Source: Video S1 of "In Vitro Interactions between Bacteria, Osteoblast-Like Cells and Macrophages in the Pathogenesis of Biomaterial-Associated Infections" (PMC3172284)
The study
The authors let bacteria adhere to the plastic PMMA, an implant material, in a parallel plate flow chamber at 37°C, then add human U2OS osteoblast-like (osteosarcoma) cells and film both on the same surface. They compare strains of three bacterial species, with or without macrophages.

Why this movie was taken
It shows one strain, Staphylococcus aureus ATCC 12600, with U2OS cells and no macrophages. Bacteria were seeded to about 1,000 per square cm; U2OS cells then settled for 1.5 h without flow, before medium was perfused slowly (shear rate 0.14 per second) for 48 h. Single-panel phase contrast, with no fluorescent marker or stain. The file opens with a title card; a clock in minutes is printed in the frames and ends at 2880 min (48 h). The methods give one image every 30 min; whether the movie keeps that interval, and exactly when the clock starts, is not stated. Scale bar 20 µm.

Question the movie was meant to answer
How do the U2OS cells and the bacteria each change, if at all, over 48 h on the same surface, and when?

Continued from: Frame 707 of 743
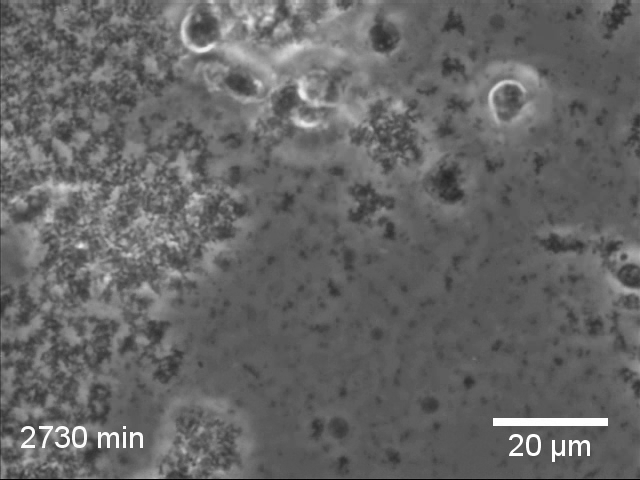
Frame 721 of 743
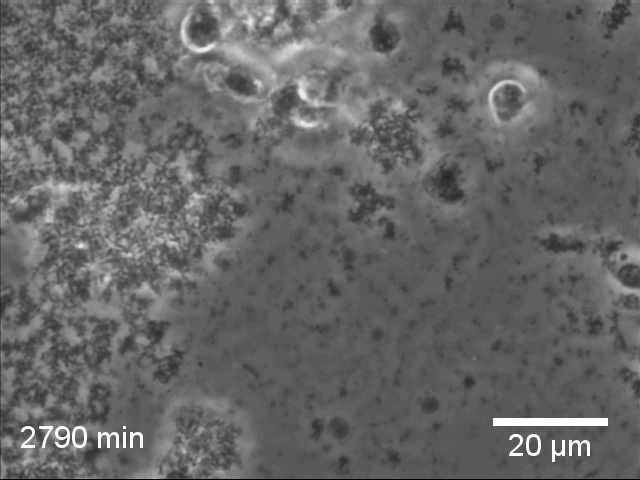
Neither the U2OS remnants nor S. aureus visibly changes between 2730 and 2790 min. The isolated right-hand cell keeps its shrunken envelope and bright-rimmed core, the microcolony beside the shrunken cell to the right of the central pair keeps its outline, and the ragged lower margin of the main colony matches clump for clump. Even the faint specks on the central plastic stay in register, although that thin cover rearranged before each of the last two such matches. This is therefore probably another run of one image under three clock values, and it cannot show that division, shedding or membrane loss has stopped.

The next distinct view is probably due near 2820 min, and may be the last useful test of whether S. aureus still exchanges cocci on the plastic. As of about 2730 min, no U2OS cell in view has a spread, intact body, so nothing suggests recovery.

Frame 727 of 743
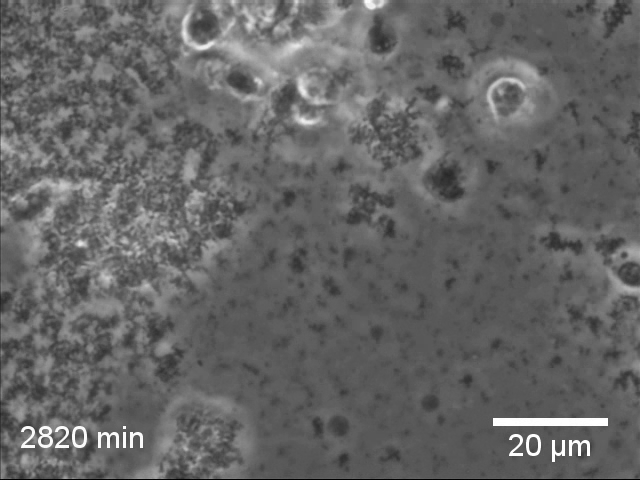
S. aureus is still exchanging cocci on the PMMA, so the preceding stillness was not a halt. Small clumps form or shift on the central plastic, and separate clumps regroup near the right-edge cell and the isolated right cell. The main colony holds its outer edge while pale gaps open or sharpen inside it, as expected if growth is offset by local detachment. This distinct view arrives when predicted, which supports sampling about every 90 min, so the changes may span that long.

The isolated right U2OS cell stays collapsed: the lost lower lobe does not return, and only a faint pale fringe lies beside the core, whose bright rim is weaker and broken on its lower right side. A leaky shell with no cortex to refill it would behave this way, and no lamella grips the plastic. A bright rounded body appears at the top edge, probably a drifting remnant.

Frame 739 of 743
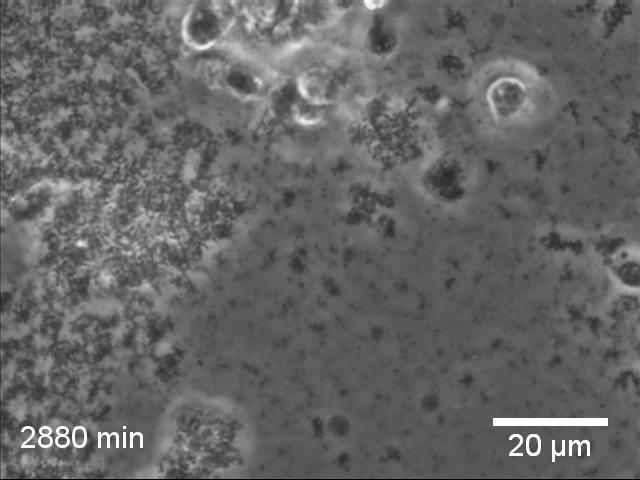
Neither the U2OS remnants nor S. aureus visibly changes between 2820 and 2880 min. The isolated right-hand cell keeps its collapsed envelope and broken core rim, and even the faint specks on the central plastic stay in register, so this is probably the 2820 min image repeated to the end of the clock. It cannot show that growth, shedding or leakage has stopped.

The last distinct view therefore gives the outcome at about 47 h: S. aureus holds much of the PMMA around the main colony and thinly dots the rest, and no U2OS cell in view has a spread, intact body. The U2OS cells did have a head start, spreading and crawling for about 20 h as the bacteria grew. They then lost their hold one after another from about 1260 min, with the last flat cell gone by 1680, mostly before bacteria covered the plastic. That order favours diffusible injury over crowding, probably by secreted toxins, but without a toxin-deficient strain or a bacteria-free control here, the cause remains unproven.

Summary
U2OS cells hold a surface through integrin adhesions and actomyosin tension, while S. aureus gains it by dividing, shedding and reattaching. From 0 to 180 min, most U2OS cells stay round and blebbing while a few spread. One speck on the PMMA triples its footprint in that time while a neighbouring speck stays constant; it becomes a granular colony by about 420 min, about 28 µm long at 960 min, then merges with a second. Meanwhile U2OS cells flatten and, from about 660–780 min, crawl; at least one knobbly cell spreads as late as 1140 min.

From about 1260 min the U2OS cells contract, round up or bleb one after another, and the last flat cell collapses by 1680. Their blebs then swell, cytoplasm is lost and compact remnants are left, which fits failing membranes and probable death. The main colony barely expands after merging, but small clumps multiply from about 1680 min and cover much of the nearby PMMA by 2190–2280, then level off. Thin cover elsewhere keeps rearranging until 2820 min, the last distinct view.

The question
The movie answers what changes and when clearly for this field, but why only partly. U2OS cells spread and move for about 20 h (frames 139–357), fail in turn between about 1260 and 1680 min (up to frame 541), and break down without recovering (541–739). S. aureus grows measurably within the first 3 h (139–177), forms an obvious colony by about 420 min (up to frame 267), contacts U2OS cells from 660 min (up to frame 357), seeds the plastic from about 1680 min (up to frame 541) and covers the area around the colony by about 2280 (627). Failure before broad cover favours secreted factors over crowding. In the companion S. epidermidis movie, many U2OS cells are still spread at 1500 min on plastic densely dotted with bacteria, so crowding alone need not round them up. No toxin, viability marker or bacteria-free control is shown. Each image is held under several clock values, so timing is good to 60 min up to 2100 min and 90 min after that.

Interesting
U2OS cells that do not touch the main colony also fail, but over about 7 h, not all together. A diffusible factor acting on cells of unequal sensitivity could explain this, as could cocci attached to or inside individual cells. Elsewhere, S. aureus biofilm-conditioned medium alone reduced osteoblast viability (PMC3691632), while phenol-soluble modulins helped kill infected osteoblasts from inside (PMC3653922). I am confident of the staggered pattern, but not of the cause, since nutrient loss or acidification could contribute. Bacteria-free controls, filtered conditioned medium, agr, psm and alpha-toxin mutants, and a membrane-permeability dye would separate these.

The main colony's edge stalls while separate clumps multiply, and a sparse zone persists beside it. Shedding may offset division, with flow or surface chemistry shaping reattachment. I am confident of the pattern and unsure of the mechanism. Fluorescent strains, faster imaging, reversed flow and surfactant-peptide (psm) mutants would test it.

Some U2OS cells bleb for many hours before spreading or crawling, so prolonged blebbing here did not mark death. It may reflect weak adhesion to PMMA; bacterial products slowing spreading are a more speculative alternative. I am fairly sure of the sequence in a few cells. Fibronectin-coated PMMA, ROCK inhibition and bacteria-free controls would test this.

